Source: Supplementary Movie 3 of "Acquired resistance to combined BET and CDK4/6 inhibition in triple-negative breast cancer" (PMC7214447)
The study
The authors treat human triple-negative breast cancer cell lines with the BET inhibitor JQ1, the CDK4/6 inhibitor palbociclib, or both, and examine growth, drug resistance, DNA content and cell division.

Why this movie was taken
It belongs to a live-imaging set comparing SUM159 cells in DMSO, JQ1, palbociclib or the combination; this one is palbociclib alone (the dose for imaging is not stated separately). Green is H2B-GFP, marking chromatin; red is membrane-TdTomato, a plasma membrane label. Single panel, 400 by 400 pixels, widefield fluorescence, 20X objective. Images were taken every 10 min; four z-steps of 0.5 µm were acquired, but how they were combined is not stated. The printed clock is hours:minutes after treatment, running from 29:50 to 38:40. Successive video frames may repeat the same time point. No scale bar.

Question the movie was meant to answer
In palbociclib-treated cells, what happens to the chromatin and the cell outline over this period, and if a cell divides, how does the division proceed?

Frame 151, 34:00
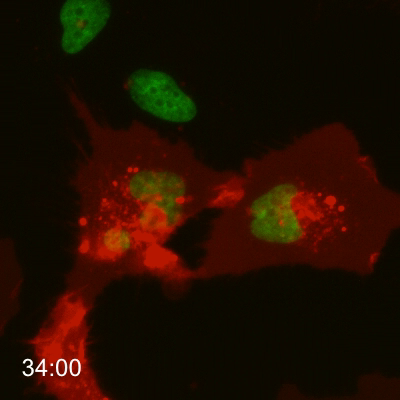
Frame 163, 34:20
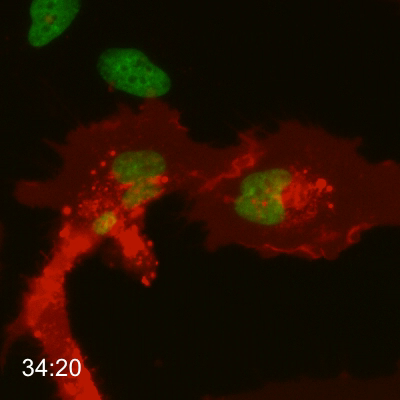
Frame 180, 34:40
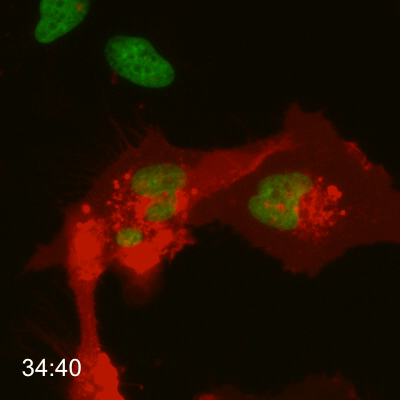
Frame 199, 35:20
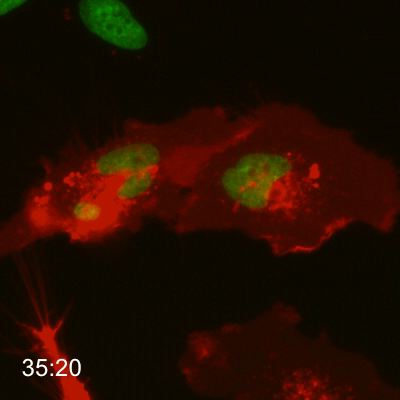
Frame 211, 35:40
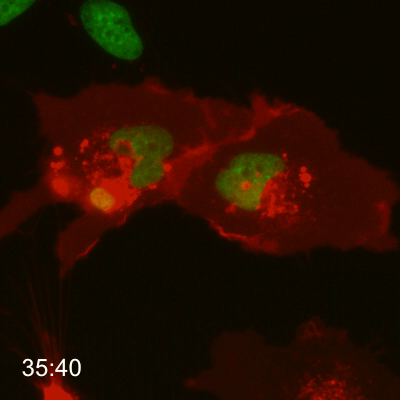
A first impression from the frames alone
The chromatin-free body may be taken up by the daughter and could be the source of the compartment that later presses on her nucleus. Seen: the body lies beside the mother from 29:50, keeps its own outline through mitosis, rides on the daughter's edge, and at 35:00-35:20 can no longer be told apart from dense cytoplasm near the small nucleus. Dense membrane bodies then move among her nuclei, and the large compartment appears at 37:30. Inference: the daughter may have engulfed a cell fragment or remnant, which then sat in a vacuole. The link is a time sequence only; the dense bodies still present at her outer side could equally be the engulfed material, and overlap without uptake is possible.

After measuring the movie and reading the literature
Cell scrap may be swallowed; vacuole link unsupported
In one cell, a membrane-rich scrap without chromatin moves from beside a dividing cancer cell into one daughter's outline, but whether it was swallowed cannot be told, and a dense body that may be the same scrap is still separate after a rimmed compartment dents her nucleus.

Whether this scrap was swallowed cannot be tested here: there is one projected plane and one membrane colour. What follows is one event in one cell, and none of five other movies repeats it.

A membrane-labelled body without chromatin accompanies this palbociclib-treated cell into and out of mitosis. It lies beside the mother at the first time point and keeps its outline while she rounds up. After division it rides on the edge of the daughter with several nuclei. Between 34:10 and 34:50 it switches between a compact, haloed mass and a spread, dotted protrusion, which could be motility or a change of focal plane. At 35:10 it lies by the small nucleus, and then blends with other dense material. So far the first reader was right.

The link from this body to the later nuclear dent is not supported. A dense mass is separable again at 35:50-36:10, overlaps other material until 37:00, and is distinct at all nine measured points from 37:10. From 38:00 on at least, it sits about 50 pixels from the outlined compartment. The simplest account is that the fragment is still this dense mass and the compartment is something else. That identity is inferred: contact with other material interrupts the track three times, measured area varied from 368 to 1133 pixels even before 35:00, and other dense bodies were present. A 400-pixel mass near the nuclear cleft at 37:10, gone at 37:20, leaves room for partial break-up.

The compartment is visible from 37:30 to the end. Between 37:20 and 37:30 the nucleus falls from solidity 0.84 to 0.62, while the sibling keeps its shape and sharpness. That argues against a whole-field focus jump, not against a local shift in depth. The nucleus was already two-lobed, with solidity 0.76-0.78 around 35:30-36:00, when a rounded red mass also overlapped it. The compartment has a bright rim and inner rings. An enlarged vacuole is plausible, since palbociclib collects in acidic vesicles, but this is untested.

Chromatin-free bodies appear in two of five other movies: a small ball carried through a control division, and a body with leg-like processes on a cell margin in the JQ1 movie, not absorbed over the frames viewed. Neither dents a nucleus as here.

The paper reports the missegregating division. Fig. 5e includes this cell but stops before these events, and the passages found do not mention uptake. The nearest opened paper shows engulfment of whole cells by senescent breast cancer cells. A fragment carried through mitosis and then taken up would be a variant, if proved with two membrane colours and z-stacks.

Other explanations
1. Engulfed, but stays as the dense side body (about 15%). For: ends within the cell's footprint near the nuclei. Against: no cup seen, no z data.
2. Engulfed, and wholly or partly becomes the compartment, the first reader's link (about 12%). For: order in time, loss of identity, the 400-px mass at f270. Against: a dense mass persists; about 2 h 20 min separates merging and onset; the appearance differs.
3. Local z-shift bringing an existing compartment or fold into view (about 10%). For: appears within one 10-min step; a rounded red mass overlapped the nucleus at 35:30. Against: sibling sharpness is unchanged, which excludes only a whole-field focus jump; the nuclear outline changes and stays changed to the end.
4. Entosis of a whole cell (about 3%). For: a crescent host nucleus is its known sign. Against: no H2B-positive inner nucleus.

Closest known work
Nearest opened: PMC9632905 (passages read): senescent MCF-7 cells overtop and engulf neighbours, and prey break from one large vesicle into smaller ones. Same: drug-treated breast cancer cell with large internal compartments. Differs: labelled whole-cell prey, 3D proof, doxorubicin. Left as new if uptake were proved: an anucleate fragment, carried beside the mother through mitosis, under palbociclib. Uptake is not proved.
PMC5505699 (passages read): mitosis-driven entosis in adherent cells; hosts more often multinucleated. Differs: whole inner cell, and it is the dividing cell that invades.
PMC10907354 (passages read): crescent host nucleus and large vacuole define entosis. Differs: no inner cell here.
PMC6756094 (passages read): palbociclib collects in acidic vesicles. Differs: no nuclear dent in the passages read.
PMC6695441 and PMC6076230: search openings only, not opened: phagocytosis by ordinary cells; engulfed cells disturb host division.

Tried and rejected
Intensity as an identity test: red is clipped. Area as an identity test: 368-1133 px before 35:00, so too variable. Phase-correlation stabilisation: offsets unreliable after recentring, not used. Automatic compartment area and distance at f258-288: picks up gaps between lobes. Whole-field focus jump: not supported by the sibling nucleus; a local z-shift remains open. C-shaped nuclei in Movie 2 arise at mitotic exit, not counted. Dense bulge beside the nucleus in Movie 6 is clipped and unrimmed, not counted.

